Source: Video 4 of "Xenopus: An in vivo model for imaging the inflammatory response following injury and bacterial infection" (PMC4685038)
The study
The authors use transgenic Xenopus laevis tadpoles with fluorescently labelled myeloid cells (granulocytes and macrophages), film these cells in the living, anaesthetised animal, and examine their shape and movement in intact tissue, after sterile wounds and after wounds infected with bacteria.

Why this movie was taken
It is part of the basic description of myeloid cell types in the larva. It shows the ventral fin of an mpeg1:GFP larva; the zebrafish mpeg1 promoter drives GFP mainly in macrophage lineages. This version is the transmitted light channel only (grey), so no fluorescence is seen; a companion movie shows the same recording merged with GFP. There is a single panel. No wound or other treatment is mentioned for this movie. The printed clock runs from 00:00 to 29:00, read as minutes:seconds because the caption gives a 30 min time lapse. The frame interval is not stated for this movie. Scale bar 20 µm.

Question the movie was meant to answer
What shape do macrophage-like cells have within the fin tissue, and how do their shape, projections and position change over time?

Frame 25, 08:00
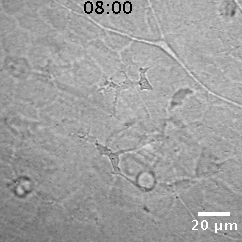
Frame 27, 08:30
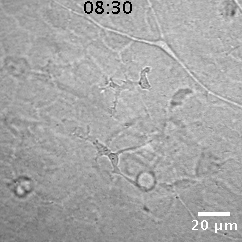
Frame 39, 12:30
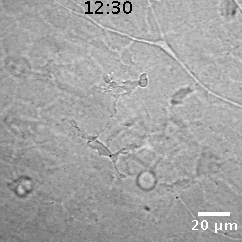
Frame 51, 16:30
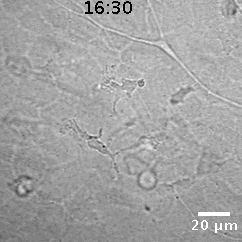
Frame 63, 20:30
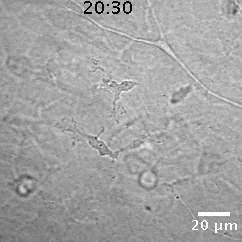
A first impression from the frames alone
A compact core is left behind for minutes while the cell relocates, then is pulled through a narrow neck in one step. Frames: by 10:30 the old body is a smooth oval on a thin link while most of the cell lies in the arbor. The oval shrinks and darkens until 16:30, collapses to a knob at 17:00 and is absorbed by 18:00. From the notes, a GFP-bright core crosses about 6 µm in 30 s. Inference: the large stiff content, perhaps the nucleus, moves last and abruptly, as in the two-stroke nuclear movement known from migrating neurons. This is a different order from steady amoeboid crawling, and the delay suggests the nucleus or neck width limits the rate. A large phagosome would look similar.

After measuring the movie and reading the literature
Macrophage's last compact lump jumps forward late
In a living tadpole fin, one macrophage emptied its old cell body into a new front over about 13 minutes, and the last compact fifth then moved about 6 micrometres within half a minute while a tiny knob stayed behind; what that lump was is unknown.

The nuclear reading cannot be tested here: there is no nuclear label, no faster sampling and no inhibitor. What can be said concerns one event in one macrophage, one of two in focus in one recording. The lower macrophage shows no such event.

The first reader's description holds. The cell builds a front to its left and empties its old body into it. By 10:30 the old body is a smooth oval with 30% of the GFP; by 16:30 it holds 21% and is about 4.3 µm across. Then it empties at once: 5% remains at 17:00 and 0.1% at 17:30, and the GFP peak moves 6.3 µm in one 30 s interval, against a median step of 0.46 µm. An area-based share, which clipping cannot distort, drops the same way. Frame repeats and drift do not explain it.

At 17:00 the core has advanced but a knob remains at the old place, and a dot stays there until 18:00. The contents therefore moved before the rear membrane let go, which a snapping tail alone does not give.

One measurement goes against the 'nucleus last' order. The body also lost 26 points of its GFP between 3:00 and 5:00, up to 10 points per interval, and a bulge of 23-41 µm² appeared in the front. That bulge is of plausible nuclear size, so the nucleus may have moved then. By 16:30 the oval is small for a Xenopus nucleus, and core brightness cannot help because the pixels are clipped. For the nucleus, the core stays compact and rearmost and makes two later 2.5 µm steps. A dark granule travels with it, so an inclusion is possible. I put ordinary rear emptying at 68%, the nucleus at 20%.

The jump appears in 0 of 3 other independent movies, of which two were usable (mmc3, mmc9). One granulocyte-like cell in mmc3 shrinks a similar round rear body gradually.

The source paper shows the knob in Fig. 1E without comment and plots stop-and-go whole-cell speed in Fig. 2C, not movement of contents. Abrupt nuclear propulsion driven from the rear is already shown in fly immune cells (PMC11894099). What is left as new is one unlabelled example in a tadpole macrophage, with the knob left behind.

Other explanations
(a) Core is the nucleus, moving last: about 20%, lowered after a check. For: it sits at the original body, stays compact, stays rearmost. Against: 26 points of content left the body at 3:00-5:00 and formed a bulge of 23-41 µm² (60%-of-peak area) at x≈121-124, equal to circles of about 5.4-7.2 µm, so the nucleus could have gone then; this bulge later spread, so it is not proven nuclear either. The oval is 4.3 µm wide at 16:30, small for a Xenopus laevis nucleus (general knowledge, depth unknown). A second clipped bright centre persists in the arbor from about 6:30 to 24:00.
(b) Phagosome, lysosome cluster or other inclusion: about 10%. For: a dark granule goes with the core. Against: a vacuole should exclude cytosolic GFP; autofluorescence not excluded.
(c) Stuck tail snapping free, as sole cause: under 2%. The knob was still in place when the core had moved.
(d) Artefact: under 1%. Repeats, drift and clipping checked; both channels agree.
(e) Neck width or nuclear stiffness sets the delay: untested, one event, neck unresolved.

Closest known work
PMC11894099 (opened passages), nearest: in Drosophila immune cells in narrow wing vessels, rear myosin II waves over 2-3 min end in forward propulsion of the labelled nucleus. Same: abrupt forward movement of rear contents in an immune cell in vivo. Differs: insect, vessel, nucleus and myosin labelled.
PMC7265309 (opened passages): dendritic cells in pillar mazes retract protrusions by microtubule-controlled contractility, with myosin at the rear and around the nucleus during cell body translocation. Same: branched immune cell moving its body. Differs: in vitro, labelled, mechanism tested.
PMC9674339 (opened passages): zebrafish microglia send the centrosome into one branch. Differs: organelle followed.
PMC8115330 (opened passages): zebrafish macrophages switch shapes while migrating; no rear contents in passages read.
PMC7490296 (abstract only): neurons move leading process first, then cell body.
PMC10711653 (not available; title seen in a reference list): 'Adaptive pathfinding by nucleokinesis during amoeboid migration'; probably very close, not read.
Left as new: one unlabelled example in a Xenopus fin macrophage, with the knob left in place after the contents moved.

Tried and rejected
Repeated frames or drift as cause of the jump: rejected. Clipping as cause: rejected, the area-based share shows the same drop. Core brightness as a nuclear mark: abandoned, clipped. My first wording that most content leaves slowly: withdrawn, since 26 points left in two minutes at 3:00-5:00. Neck width from GFP: too coarse. Darkest-pixel tracking of the granule: jumps between features, so read by eye. Lower macrophage as a second case: none. mmc9 bulb shrinking over about 4 min: may belong to another cell. mmc7: too blurred. The 2 min movies (captions) cannot test a 30 s step.

